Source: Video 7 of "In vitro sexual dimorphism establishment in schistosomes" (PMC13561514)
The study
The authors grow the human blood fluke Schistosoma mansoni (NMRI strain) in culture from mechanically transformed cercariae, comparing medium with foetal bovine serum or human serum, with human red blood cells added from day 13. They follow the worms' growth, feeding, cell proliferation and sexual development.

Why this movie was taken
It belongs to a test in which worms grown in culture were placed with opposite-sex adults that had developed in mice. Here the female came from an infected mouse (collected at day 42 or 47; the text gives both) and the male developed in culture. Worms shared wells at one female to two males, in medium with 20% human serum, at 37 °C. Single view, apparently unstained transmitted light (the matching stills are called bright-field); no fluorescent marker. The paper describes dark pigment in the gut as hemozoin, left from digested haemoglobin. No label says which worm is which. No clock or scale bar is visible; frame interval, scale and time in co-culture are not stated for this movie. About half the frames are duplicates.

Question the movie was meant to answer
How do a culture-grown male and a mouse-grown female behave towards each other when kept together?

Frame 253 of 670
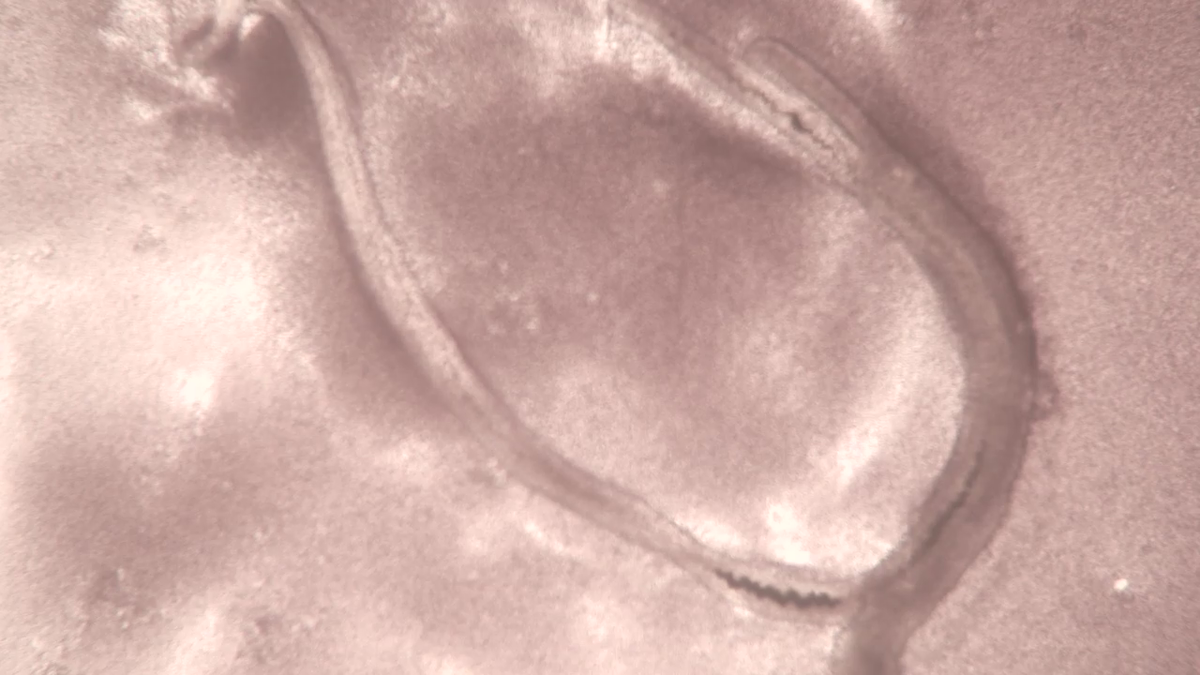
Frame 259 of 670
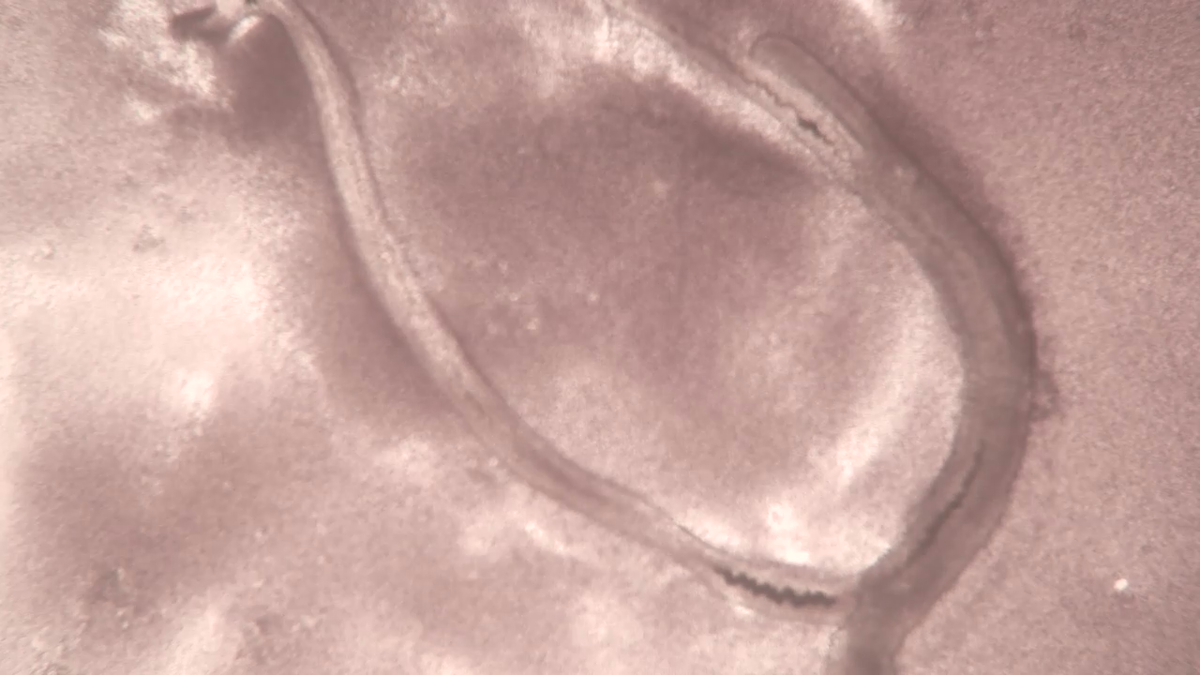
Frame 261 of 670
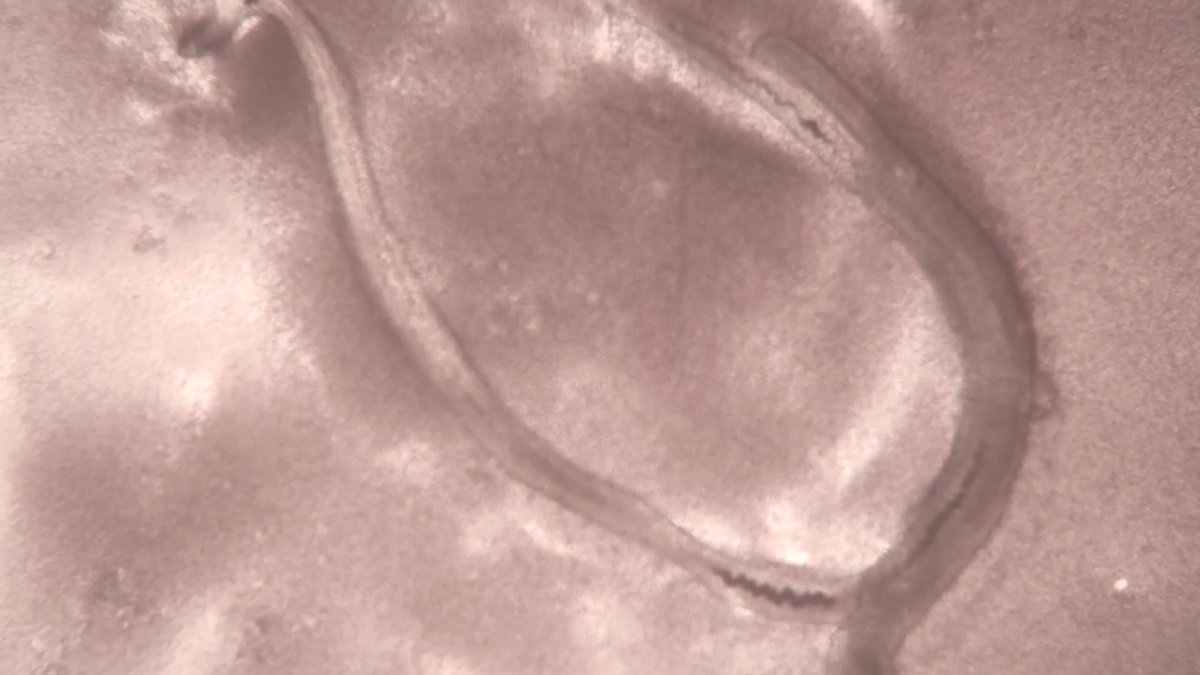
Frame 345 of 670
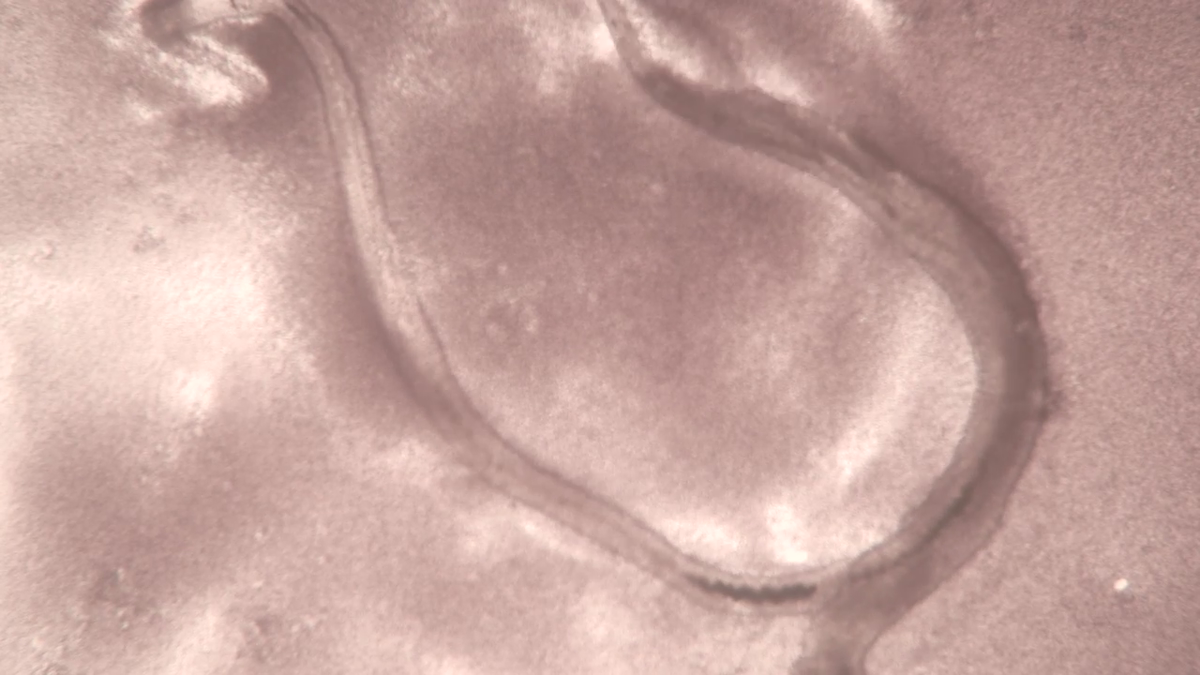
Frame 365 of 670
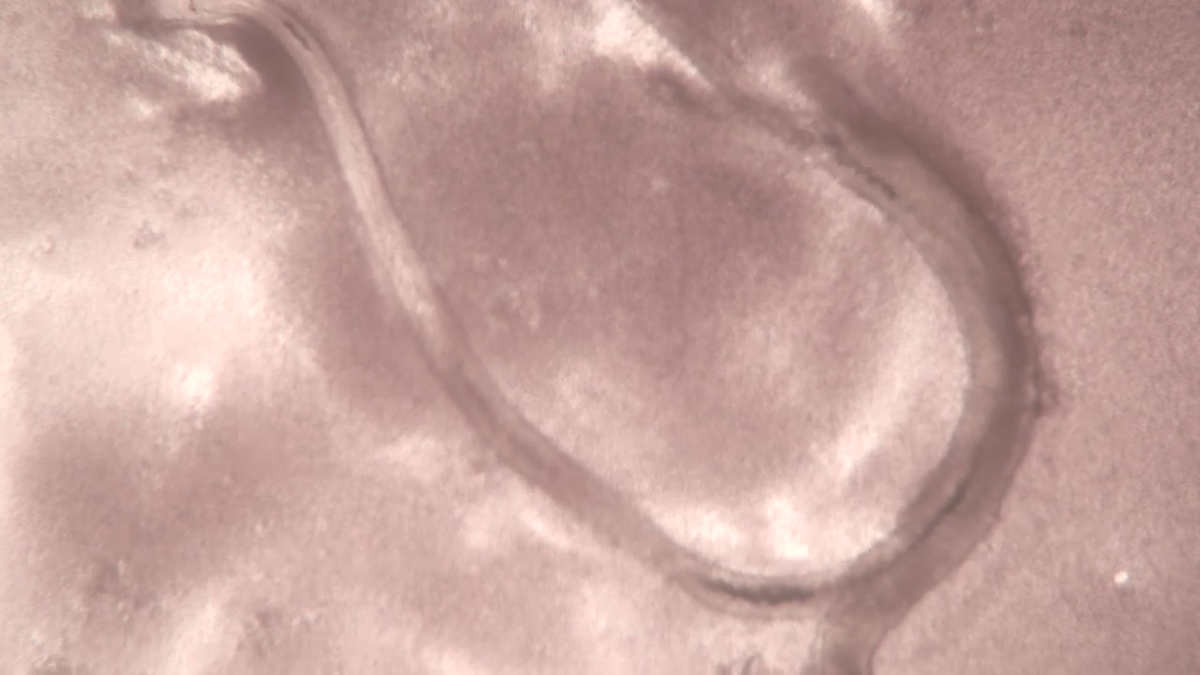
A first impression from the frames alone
The gut column switches between an evenly scalloped and a smooth state, apparently on both sides of the canal lip together. Seen: the plug has a regular sawtooth edge, clearest at 210-306 and 439-497. The inner streak is also wavy around 401-497. By 516 the plug is smooth, short and thick, and the inner streak has become a smooth, diffuse band. Known: the schistosome gut has a muscular wall and folded lining. Inference: the even teeth may mark spaced wall folds or circular muscle. A near-simultaneous change inside and outside the canal would mean a shared gut state rather than a local squeeze. Teeth are sharp when the column is long and lost when the body shortens, the opposite of passive pleating. Roll or focus change could mimic part of this.

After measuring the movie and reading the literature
Worm's gut contents zigzag, then become straight
In one paired blood fluke in one film, the dark gut contents lie in a regular zigzag and then, once, turn into a short, thick, straight plug within about 20 frames; the dark streak inside the partner's canal is probably more of the same worm's gut, and what causes the change is untested.

Untested first: the cause. One unlabelled view cannot separate gut muscle, passive movement and body roll. The count is one clear switch, in one pair, in one movie.

The slender worm, presumably the female, carries a dark plug of gut pigment just outside the thick worm's canal. The first reader saw a sawtooth edge that later became smooth, apparently on both sides of the canal lip together.

The sawtooth is real. Straightening the plug in each non-duplicate frame shows both edges bending the same way: a zigzag of the whole column, not scallops. At frames 439-499 the edges correlate at 0.84, repeating every 20.5 px. Between 499 and 519 the zigzag fades, the plug shortens from as much as 133 px to 91 px, and it widens from about 14 to 19 px. Edges sharpen meanwhile, so blurring is not the cause. The states are graded: intermediate forms occur early, and in-phase edges partly return near 600.

Two parts of the reading need changing. First, the inner streak is probably the same worm's gut. A beaded pigment thread crosses the lip at 511-519, and at 627-649 plug and inner pigment form one column (by eye). The inner streak is only weakly wavy and follows the plug loosely before the switch (rho 0.29). Second, zigzag strength does not follow plug length in 191-499 (rho -0.10), though it does weakly once the switch is included (+0.28). Apparent body width is a better match (+0.55). This leaves passive pleating open; it does not prove it.

A fixed culture-grown female in Video 4 has a gut wall in pouches with bright actin at the crests. That is one of three stacks opened, and its folds look much closer together relative to body width than this zigzag, so the link is weak. Videos 5 and 6 show no usable gut column in the frames surveyed.

Roll is the main rival: a flat zigzag turned edge-on would look smooth, and the body looks narrower after the switch. A narrower body also sits badly with simple shortening, and apparent pigment mass was not constant. The plug's shortening argues against roll alone.

The source text and legends searched mention no gut movement or folding; its figures could not be opened, including Figure 6D. The nearest paper opened reports strong anterior gut activity before regurgitation in males (PMC4133383). What is left as new is a zigzag pigment column, lost once. I rate it a modest case of a movable gut.

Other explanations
1. Body roll (about 30%): a flat zigzag or ribbon seen face-on looks toothed, and edge-on looks smooth and broad. For: apparent body width falls 42.5 to 36 px as the plug widens, and the whole pair moves then. Against: plug length falls about 30% and crest spacing falls slightly, which roll alone does not give. The length trace jitters, so this is moderate evidence. Not excluded.
2. Pigment packed by flow or a local squeeze (about 12%): the plug's thin left tail is taken up at 509-519, and pigment beads appear at the lip; apparent optical mass goes 525 to 707 to 510, but that measure is sensitive to focus and background.
3. Focus change only (under 5%): edges sharpen as teeth vanish.
4. Two worms' guts changing in step (under 5%): pigment looks continuous across the lip.

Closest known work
Nearest: PMC4133383 (opened), a review: the reunited gut is one tube surrounded by vitelline follicles in the female, lined with lamellae; 'intense motor activity in the anterior gut' precedes regurgitation in males. Same: hemozoin-filled gut that moves. Left as new: a regular zigzag of the pigment column in a paired, probable female, and its loss, seen once.
PMC3723592 (opened): feeding movies; circular and longitudinal muscle lattice and peristalsis of the oesophagus; vomiting powered by gut contractions. Differs: oesophagus and anterior gut of males, no zigzag.
PMC7117911 (search result only, a check, not opened): planarian intestine atlas; not this behaviour.

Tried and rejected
Plug length as the driver within 191-499: no relation (rho -0.10); weak positive when the switch or all frames are included (+0.28, +0.29). Defocus as sole cause: rejected. Plug/body width ratio (-0.66, -0.80) is not used as independent support, because plug width and zigzag amplitude come from the same edge trace. Conserved pigment mass: not constant, unusable. Tooth counts after 515: too noisy. Spot-to-lip distance as body length: the spot is probably gut pigment, not a fixed landmark. Frames after 611: plug merges with inner pigment.

